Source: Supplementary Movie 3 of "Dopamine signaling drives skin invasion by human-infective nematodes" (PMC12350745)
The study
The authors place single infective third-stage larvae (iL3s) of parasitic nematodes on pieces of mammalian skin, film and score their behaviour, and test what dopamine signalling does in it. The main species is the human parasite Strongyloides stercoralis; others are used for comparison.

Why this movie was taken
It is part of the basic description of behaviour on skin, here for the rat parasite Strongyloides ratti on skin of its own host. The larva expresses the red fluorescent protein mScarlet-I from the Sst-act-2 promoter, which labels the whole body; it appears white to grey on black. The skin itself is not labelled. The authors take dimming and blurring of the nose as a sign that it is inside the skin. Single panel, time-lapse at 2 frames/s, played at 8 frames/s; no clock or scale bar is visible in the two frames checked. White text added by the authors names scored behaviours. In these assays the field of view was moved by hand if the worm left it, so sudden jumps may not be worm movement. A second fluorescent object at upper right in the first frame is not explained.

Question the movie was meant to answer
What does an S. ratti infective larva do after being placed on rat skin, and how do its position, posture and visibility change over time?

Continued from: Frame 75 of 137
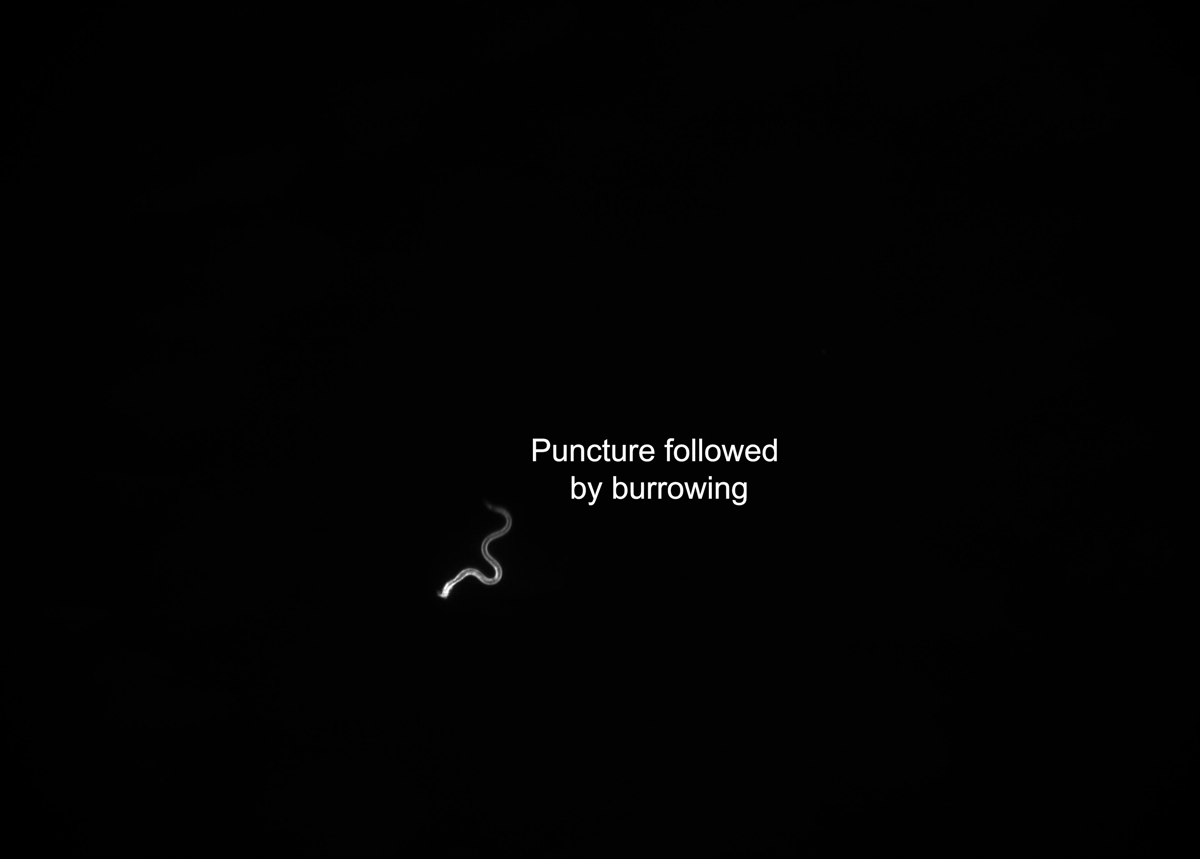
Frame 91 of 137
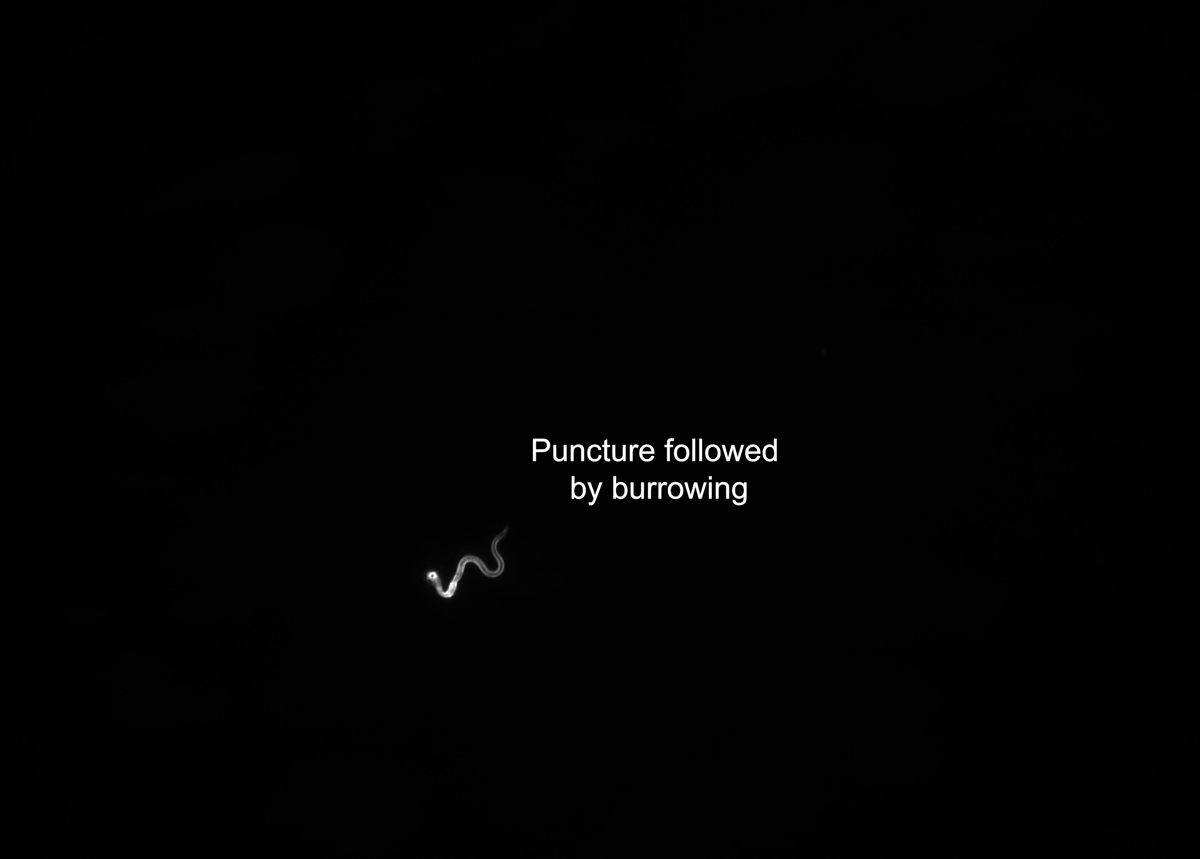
The larva has regained traction and advances, and its head then begins to leave the surface plane. Its tail follows the existing track by nearly a fifth of a body length in about 6.5 seconds, while the bends stay nearly fixed on the skin. The nose turns sharply and moves ahead mostly in the first half; a new bend remains where it had been lodged.

At the scored puncture the body now crosses a fixed threshold: it is narrow just before it, then abruptly wider and brighter beyond, and this step keeps its place as the body slides through. The front fifth or so therefore probably lies in a shallow tunnel rather than having come free, although contact with a ridge on the skin could look similar. In hookworms, larvae that have entered the epidermis can run parallel to the surface (PMC10676818).

During the turn the tip dims relative to the bend behind it, the authors' sign of a nose inside skin. The nose then nearly stops while the tail keeps advancing, and the visible body shortens by about 8% with its bends unchanged, so the head is probably steering out of the viewing plane. The tip becomes a small bright ring, probably the body viewed partly end-on, heading steeply down or lifting up.

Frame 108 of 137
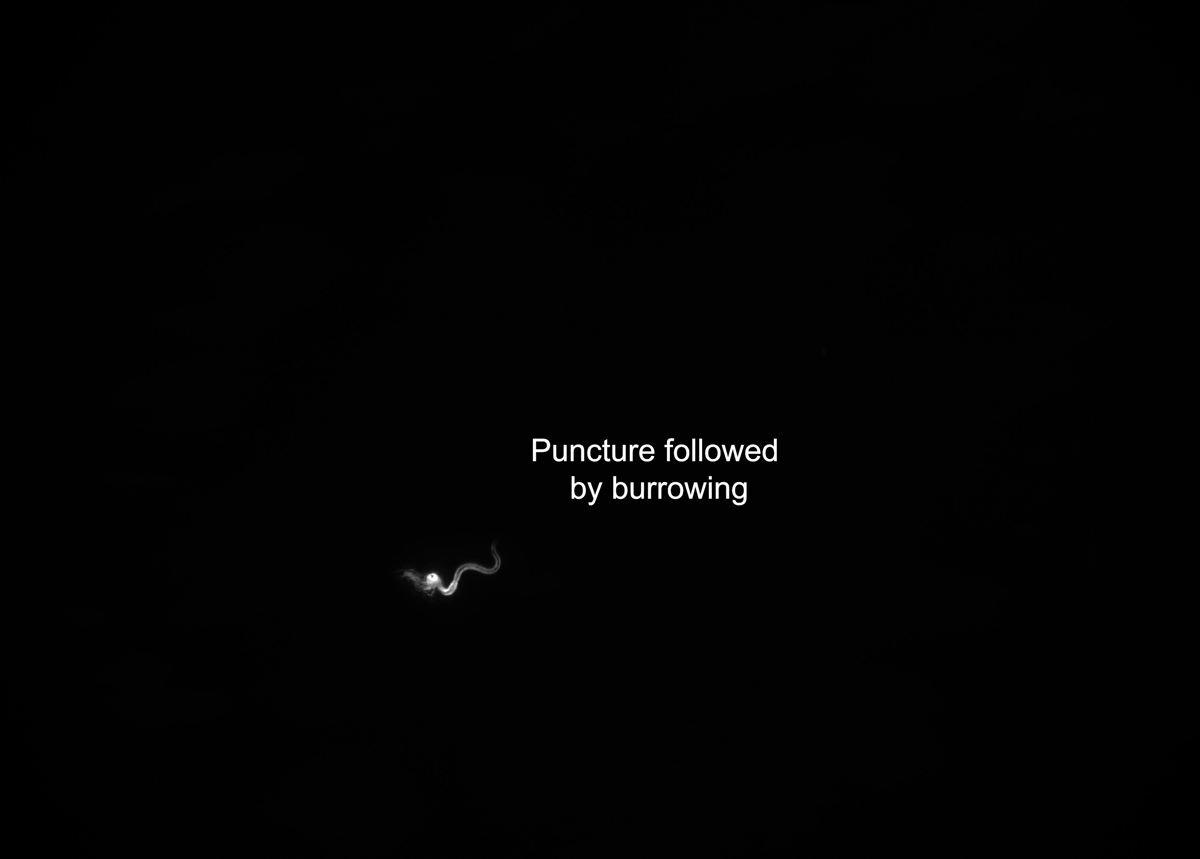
The larva is now feeding its front end deeper into the skin, the clearest evidence of burrowing so far. A blurred, patchy mScarlet-I signal appears beyond the bright ring and grows to roughly a sixth of a body length, probably the head seen through scattering tissue. The ring barely moves, so it is probably where the body turns steeply downward; this favours the downward reading of the last frame and makes the ring a bend rather than the nose tip. A fixed ring with a dark centre could also outline a pore such as a hair follicle, a route *S. ratti* can use (PMC10676818), but the skin is unlabelled.

The body behind supplies the length in two ways. The tail advances by about a tenth of a body length, mostly in the first 3.5 of 6.5 seconds; then it slows while the mid-body bends flatten. The bend just behind the ring stays put, perhaps bracing the thrust, although the buried head may also be gripping tissue and pulling. The glow changes shape, perhaps because the head sweeps from side to side. Scattered light alone could blur it, but the length behind the ring shortens by about as much as the glow grows, which supports entry.

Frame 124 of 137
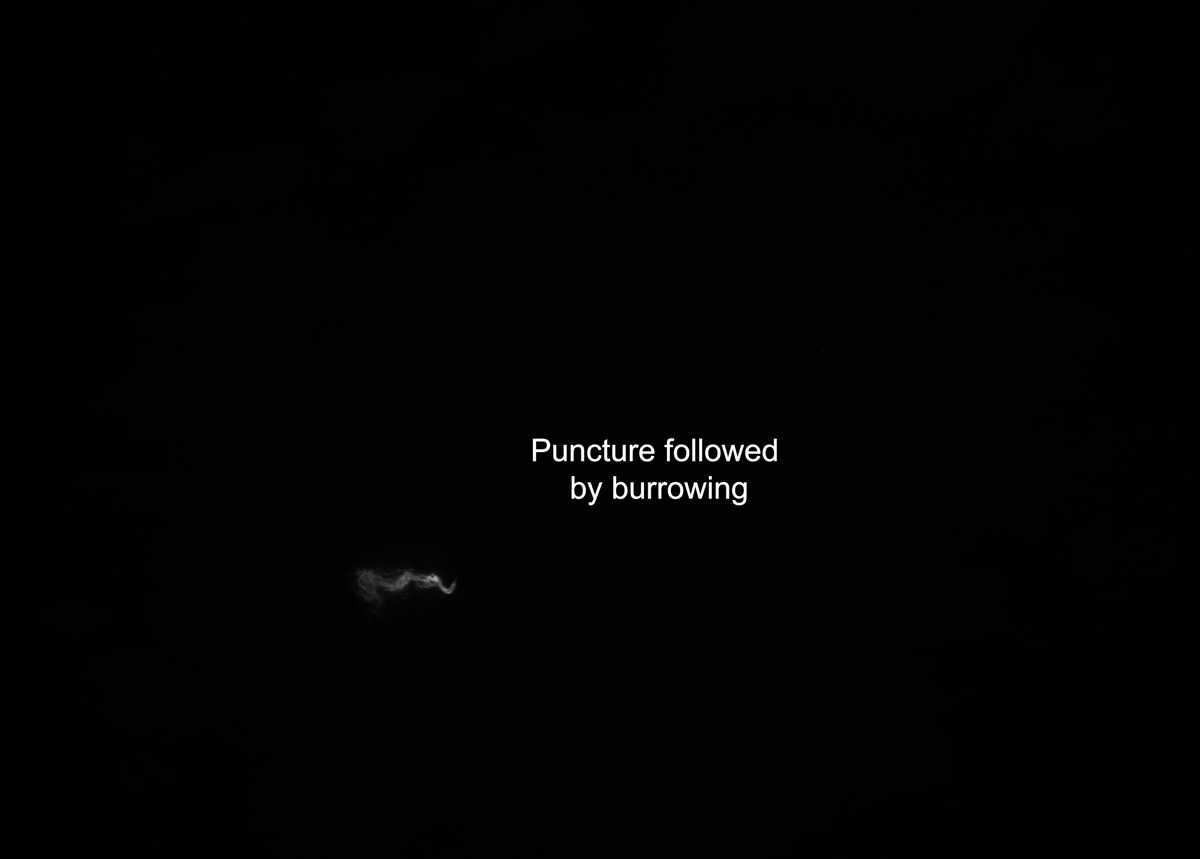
The larva now threads most of its body through the ring site. Over about 6.5 seconds the length still sharply visible behind it shrinks by about 70% to a short hook, while the blurred mScarlet-I signal beyond it more than doubles its reach. This matched loss and gain, with the site itself fixed, strongly supports true burrowing over defocus.

Entry speeds up: the visible length shortens about one and a half times as fast in the last two seconds. The rearmost bend, a former mid-body bend that had held its place on the skin since the head turned, straightens first and the tail cuts inside its old track, so the buried front is probably now pulling the rear along. The bend beside the ring persists, perhaps guiding or bracing the body; it lies beyond the scored puncture, so a shallow tunnel may hold it. Less resistance to the tapering tail could also explain the acceleration.

The buried body still forms waves, probably undulating against surrounding tissue. Its long sideways extent and visibility suggest a shallow, slanting tunnel, though depth cannot be measured. The bright ring fades, probably as thinner tail passes through the steep turn.

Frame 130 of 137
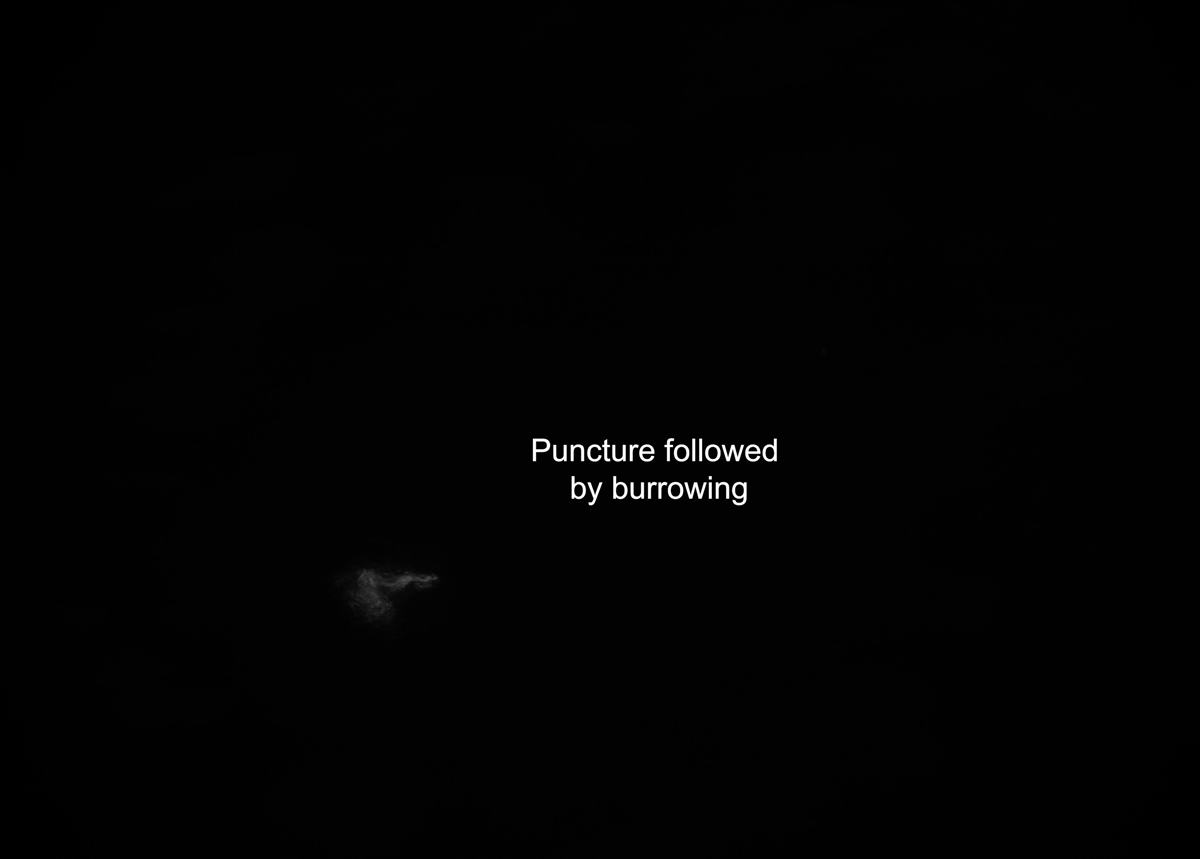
The larva has drawn almost its whole body into the skin. Over about 2.5 seconds the last visible hook slips steadily through the fixed ring site, leaving at most the tail tip there. The tail retraces the hook around the bend beside the ring, which keeps its place until the tail passes. This suggests that the walls of a shallow tunnel, or surface contact, held the bend while the buried body pulled the tail through.

Inside the skin, the front now extends at a steep angle to the first stretch of tunnel. The corner stays nearly fixed as the mScarlet-I signal beyond it grows, so the body is probably following a path opened by the head. The head may have steered there or been deflected by a stiffer layer or hair follicle; the unlabelled skin cannot show which.

The whole signal also spreads and loses about 8% of its total brightness, probably too fast for bleaching, suggesting that more of the body lies beneath scattering tissue. Descent is likely, though its depth cannot be measured.

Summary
A nematode larva moves by alternating contractions of opposed body-wall muscles against a pressurised body. This *S. ratti* larva used that one system to explore, push and burrow. After a scored push at about 0.5 s, it swung its head, then crawled through bends that stayed nearly fixed on the skin (about 3–8 s), pausing at about 5 s for a second, very brief scored push. By about 8 s its nose had stopped, and from 8.5 s, for roughly 13 s, the authors score a third push: the tail kept advancing while the front folded and the nose worked at one spot from changing angles.

The authors score puncture and burrowing from about 23 s. Most of the body stayed in view, but the nose faded as it moved past that site, and the body then slid through a fixed step in width and brightness there, so the front was probably in a shallow tunnel. By about 36 s the front appeared as a bright ring, probably the body turning steeply downward. Blurred mScarlet-I signal then grew beyond this fixed ring (clear by about 42 s), and the visible body shrank to a short hook by 49 s. At about 52 s the authors score penetration as complete. Entry probably combined pushing from behind with later pulling by the buried front.

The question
The larva pushed, crawled briefly, pushed again for longer, then entered completely within about 52 s, by the authors' scoring. Its posture went from travelling waves to a folded neck behind a nearly stationary nose, then to a body threading through one site. Its signal changed from sharp to dim and scattered. Related work describes the same cycle of pushes, punctures and burrowing, with *S. ratti* pushing almost at once on rat skin (PMC12495621).

The movie answers the question clearly for this individual: frames 9–21 show mainly crawling, 23–55 pushing, and 93–131 burrowing. It answers only partly when the skin was breached, because the head was still mostly bright at the scored puncture (frame 59) and the step there could also be a surface ridge. Depth cannot be measured, and one larva cannot establish typical behaviour.

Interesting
1. Entry may have had two stages. About 13 s passed between the scored puncture and the first scattered signal beyond the ring, while the front ran only about a fifth of a body length past the puncture; most of the body then followed in about 15 s. Getting through or under the outer layer may be the slow step. The timing is clear, but the cause is uncertain. Comparing many larvae on intact and outer-layer-stripped skin, with depth-resolved imaging, would test it.

2. One rear bend held its place from the crawl through all the pushing, until the tail slid past it at about 35 s. During final entry the bend that was then rearmost straightened instead, and the tail cut inside its track. This could mark a switch from pushing to pulling; moderately sure. Muscle calcium imaging, or laser damage to rear muscle before or after head entry, could separate pulling from easier passage of a tapering tail.

3. The unexplained object in the first frames has the same dim, fibrous look as the buried larva in frame 130, and one end changes its bend within about 2 s, so it is probably another living larva in the skin. A sister study reused one skin sample for up to 10 larvae (PMC12495621). Any influence of one entry on the next is speculation. Depth-resolved imaging could confirm its identity, and fresh versus previously used skin could test influence.

